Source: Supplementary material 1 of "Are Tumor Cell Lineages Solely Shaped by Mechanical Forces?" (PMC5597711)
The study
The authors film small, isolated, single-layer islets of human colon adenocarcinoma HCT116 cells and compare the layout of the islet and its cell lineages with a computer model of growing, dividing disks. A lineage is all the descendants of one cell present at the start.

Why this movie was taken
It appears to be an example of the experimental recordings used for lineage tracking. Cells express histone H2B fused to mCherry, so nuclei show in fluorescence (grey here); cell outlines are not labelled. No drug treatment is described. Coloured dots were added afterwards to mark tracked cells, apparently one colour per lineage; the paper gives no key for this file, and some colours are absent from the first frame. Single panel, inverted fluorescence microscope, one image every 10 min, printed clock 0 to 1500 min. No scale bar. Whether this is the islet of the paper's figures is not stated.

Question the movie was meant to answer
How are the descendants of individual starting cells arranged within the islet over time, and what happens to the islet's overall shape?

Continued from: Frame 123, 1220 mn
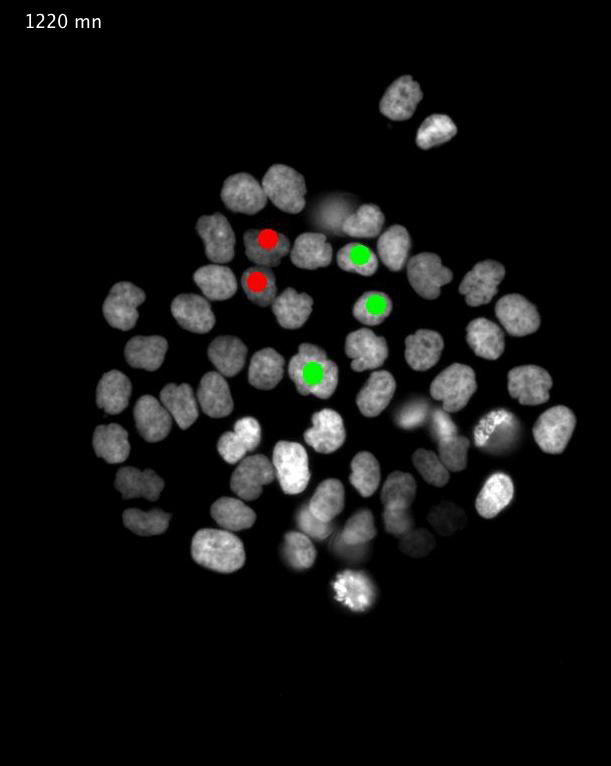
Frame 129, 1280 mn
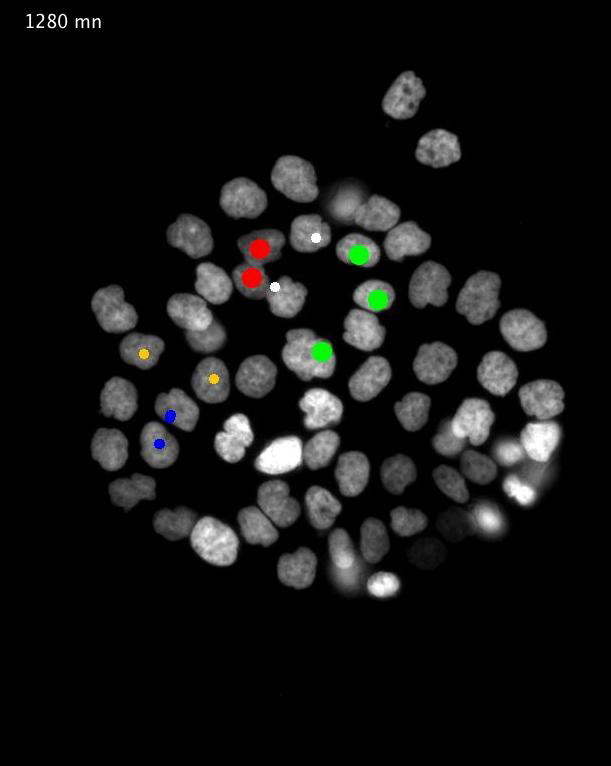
The islet packs three more divisions into its crowded lower flank and margin, reaching about 63 nuclei with almost no outward spread. The condensed outer flank cell forms a plate by 1230 min, blurs, then segregates by 1250. Its neighbour goes from granular prophase at 1230 to anaphase by 1260. Daughters of both are partly blurred, one beneath a rim nucleus, so crowding and mitotic rounding probably stack them temporarily. The lower rim cell has probably divided too, leaving one compact nucleus in focus and a blurred body under a neighbour.

Older newborns re-spread: the inner flank daughters and the overlapping lower sister sharpen. Across the islet, an interphase nucleus slides partly under its neighbour and blurs; mitotic rounding or squeezing could explain this.

The upper pair regains near contact, while the central lineage shifts upward together without closing its gap. Some newly marked pairs are adjacent, but others lie a cell or more apart; if these are sisters, cohesion varies between lineages. The detached daughters move farther apart, one nucleus enlarging, probably as it spreads.

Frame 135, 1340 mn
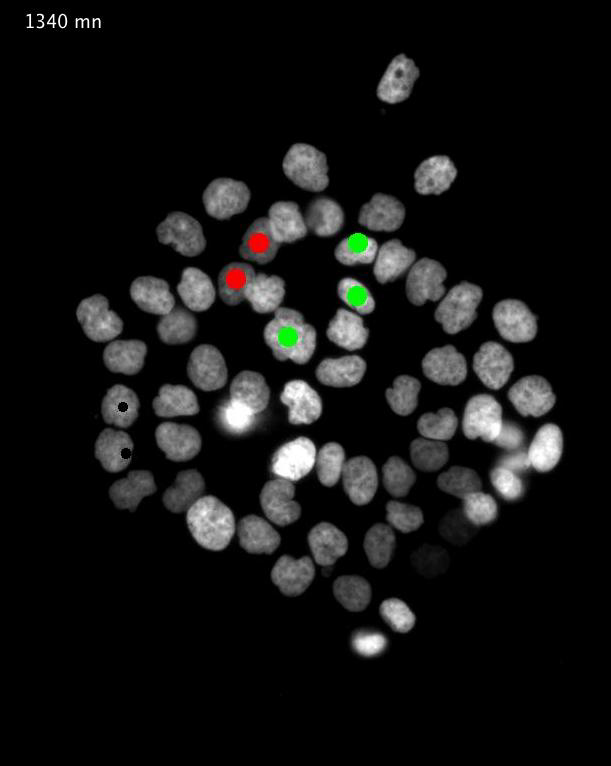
The islet pauses division, at about 63 nuclei, and probably loses a central cell. The bilobed nucleus beside the brightest one condenses by 1290 min into a smooth, intense mass, trails a blurred tail at 1310-1320, then slips out of focus against a neighbour. It shows no segregation, so pyknosis and extrusion fit better than mitosis. This is the misshapen daughter of the very bright cell that divided near 910 min, so it lived about 6 h, perhaps dying of that faulty division, while its sister stays in interphase.

Crowding eases elsewhere. The blurred lower-margin body emerges as a compact nucleus beyond its probable sister, supporting division there and pushing that margin outward. The nucleus squeezed under its neighbour at 1280 slides free in interphase, so it was not dividing, and an upper blurred nucleus regains focus and texture.

The upper same-marker pair loosens slightly; the central lineage keeps its gap. One four-cell lineage forms a loose strip from interior to lower margin, clustered but not compact. The detached daughters part further, one moving outward, the other back near the islet's rim.

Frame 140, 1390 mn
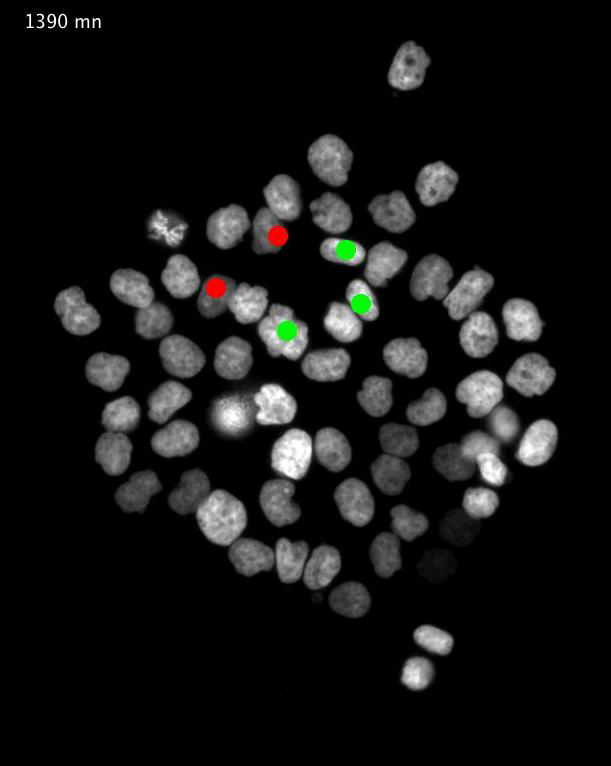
The islet spreads and resettles more than it divides, staying near 63 nuclei. One upper-flank rim cell enters mitosis: its chromatin is interphase at 1370 min, granular at 1380 and condensed into separate, bright chromosomes now, probably prometaphase.

The suspected dying central nucleus swells into a dim, grainy halo by 1350, then partly re-concentrates without yielding daughters. It has probably risen above the layer, supporting extrusion, although chromatin breakdown could also dim it.

Local stretching reopens the upper same-marker pair, nearly doubling its spacing, mostly after 1370, with no nucleus wedging in. A second marked pair, interleaved with it, lengthens along the same direction, so neighbours probably move as a group as that flank shifts outward. The central lineage barely changes its spacing.

At the lower margin, the probable sisters rotate, come into focus and leave the rim together: their nuclei now lie more than a nuclear length beyond the islet, favouring motility over pushing. The crowded opposite flank starts to unstack.

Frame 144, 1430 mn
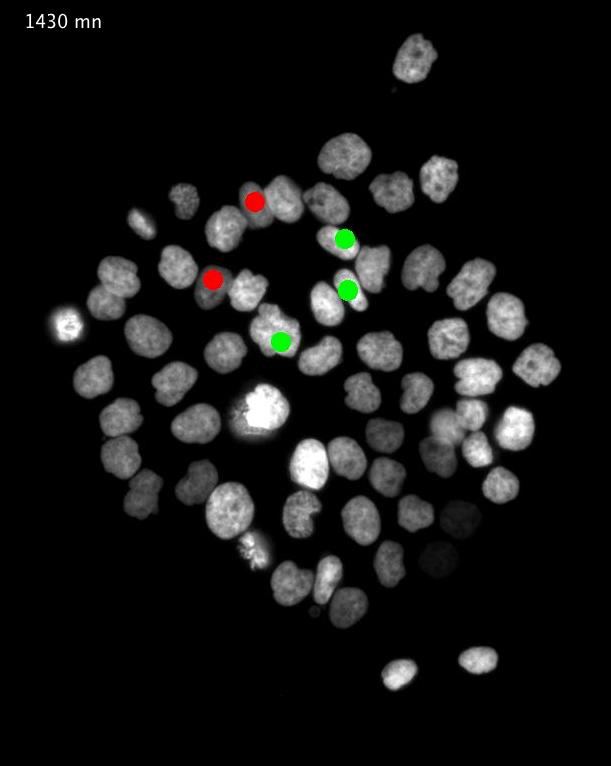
The islet resumes dividing along its left and lower-left margin, reaching about 64 nuclei with little net spread. The upper-flank prometaphase cell aligns an edge-on plate by 1400 min and segregates it by 1410. Its daughters then swing along the rim, one already with a rounder, grainy nucleus while the other stays compact. A cell farther down that rim is granular at 1400, condensed by 1410 and plate-like by 1420; its rounder mass now is probably a tilted plate, since no daughters are visible. A lower-flank cell condenses by 1420 and appears to be aligning its chromosomes.

The suspected dying central body now overlaps its lobed neighbour, whose added brightness suggests that it lies above the layer. This favours extrusion, without proving death.

The crowded flank unstacks further as a blurred nucleus regains texture. The lower detached sisters double their spacing, favouring motility. The upper pair widens slightly as one sister slides to the rim; the central lineage keeps its gap.

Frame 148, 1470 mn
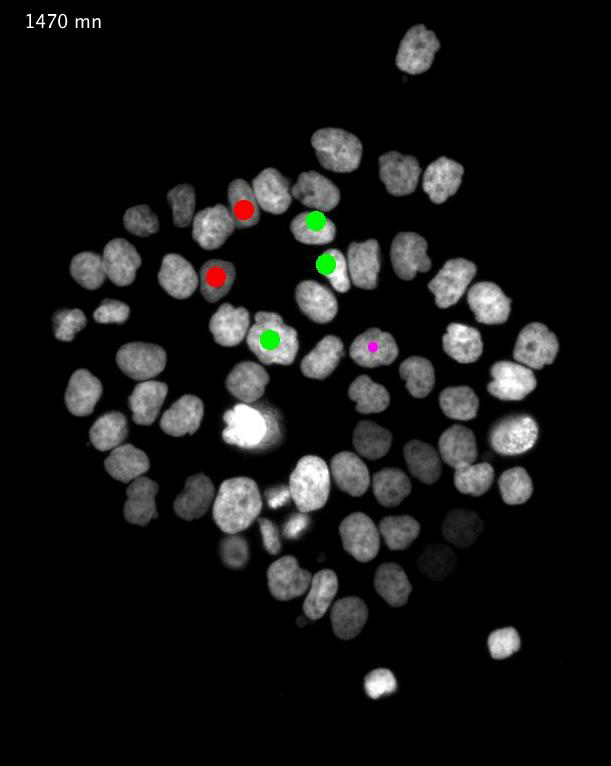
The islet completes three divisions along one flank and its lower side, reaching about 67 nuclei, and its nuclear field grows about 6% in area by lengthening rather than widening. The tilted-plate rim cell is confirmed as mitotic: it segregates by 1440 min, leaving one daughter at the edge and one inward. On the lower flank, chromatin forms a ring-like rosette at 1440 and splits by 1450; one daughter is now blurred, probably still lifted out of the plane. Its neighbour goes from granular chromatin at 1430 to a plate by 1450, holds it at 1460 and has segregated now.

The opposite flank unstacks quickly: its blurred nucleus is sharp by 1440, and the three overlapping nuclei then re-spread. A rim nucleus there now blurs and looks larger, perhaps through mitotic rounding.

The dim central halo passes from one side of its bright neighbour to the other, fitting a body lying above or below the layer; extrusion remains likely.

The upper pair tightens slightly, while the central lineage's two upper cells shift together, keeping their gap from the third. The detached lower sisters part further, favouring motility.

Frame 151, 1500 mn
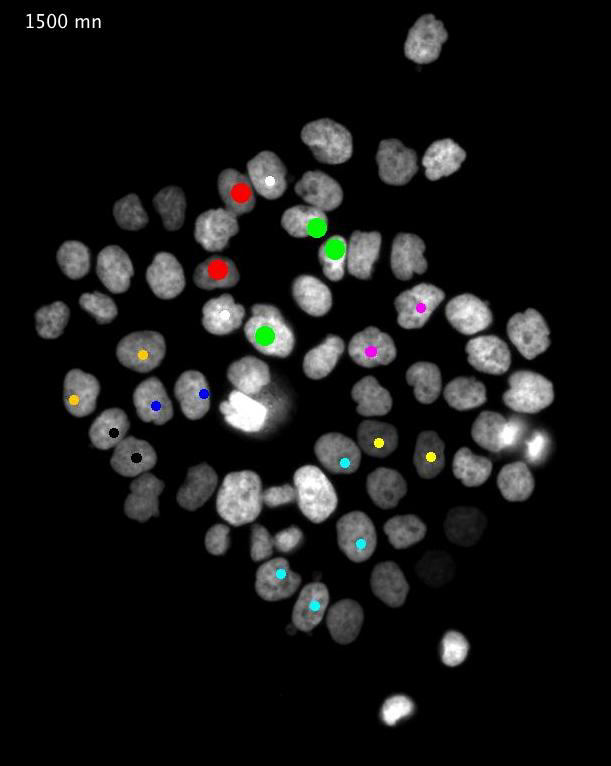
The islet ends still dividing, at about 68 nuclei. From roughly 28 at the start, that averages one doubling per 19-20 h, close to HCT116's usual rate. The blurred rim nucleus was indeed mitotic: its chromatin is condensed and rosette-like by 1480 min, a plate at 1490 and in anaphase now. It splits roughly across the rim, with one mass over an inner neighbour, adding to crowding. The lower-flank newborns decondense, the lifted one regaining focus, and rim daughters opposite move outward, so the field is almost as wide as tall.

The central halo spreads, then dims beside its bright neighbour, still favouring extrusion. The lower detached sisters reverse and approach as one turns back, suggesting motility rather than steady drift.

The final markers show several adjacent pairs, a loose four-cell strip, and a pair separated by unrelated cells. The two central gaps persist. Lineages therefore stay local but not always contiguous, consistent with growth forces plus motility, though nuclei alone cannot separate these causes.

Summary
The HCT116 islet grows as a crowded, mobile single layer. Nuclei rise from about 28 to 68 in 1500 min, one doubling per 19-20 h, with division bursts around 60-130, 630-770 and 1190-1260 min. Dividing cells usually condense their chromatin, align a plate and segregate it within about 30-40 min. Daughters often blur, probably lifted by rounding or stacked by crowding, then usually return to focus as they re-spread.

Growth and resettling alternate: 190-340 and 1280-1390 min are mostly rearrangement. Between 480 and 790 min the nuclear field grows only about 5% while cell number rises by nearly a third; over the whole movie it grows about 2.7-fold, at least in step with cell number, so crowding is relieved with delay. Neighbours exchange places, and divisions sometimes wedge relatives apart. A leading cell leaves the upper margin by 680 min and divides outside at about 940; one daughter later returns near the rim. A pair of probable sisters leaves the lower margin by 1390. A very bright central cell divides irregularly near 910, and one bilobed daughter probably dies or is extruded after 1290. Mechanical pushing and active motility both fit; neither is measured here.

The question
The movie answers the question partly. Descendants stay local but not always contiguous. At 1500 min several marked pairs lie side by side, while the four-cell lineage, from two marked relatives that divide at 940 and 1190, forms a loose strip. The central lineage divides by 130 and 1060 min; at the end two cells are adjacent and the third is set apart. One upper pair is close at 680, separated at 1070, touching at 1280 and separated again at 1500, so separation is reversible. The main islet goes from slightly elongated at 0 to roughly round at 1500, with detached cells above and below. Intermittent markers, late-starting lineages, at least one lineage marked through only one of its two daughters, a single islet and invisible cell outlines limit the answer.

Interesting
Inherited H2B-mCherry level: one faint cell's daughters remain equally faint from about 1010 to 1500 min, and the very bright cell's daughters are both very bright. Expression level may be heritable over a cycle, making brightness a lineage clue. Fairly sure for the faint pair; focus could contribute, and the brightest nuclei saturate. Test: quantify confocal-integrated intensity across tracked sisters and unrelated neighbours.

Escaping cells: single cells or sisters leave the margin, and one leader jumps back as it enters mitosis near 910 min. This could mean active migration with adhesions partly retained through rounding. Moderately sure of motility, unsure of attachments. Test: image membrane, E-cadherin and actin, and inhibit Rac1 or Arp2/3.

A faulty division with a delayed fate: the very bright central cell condenses at 870 min and splits out of the plane by about 910. One daughter returns as an ordinary interphase nucleus; the other stays bilobed until 1280, condenses by 1290, then becomes a grainy halo. Mis-segregation may lead to death hours later. Moderately confident in the division and the identity of the bilobed nucleus, less in the cause of death. Test: three-dimensional imaging with a caspase-3/7 reporter and a membrane label.

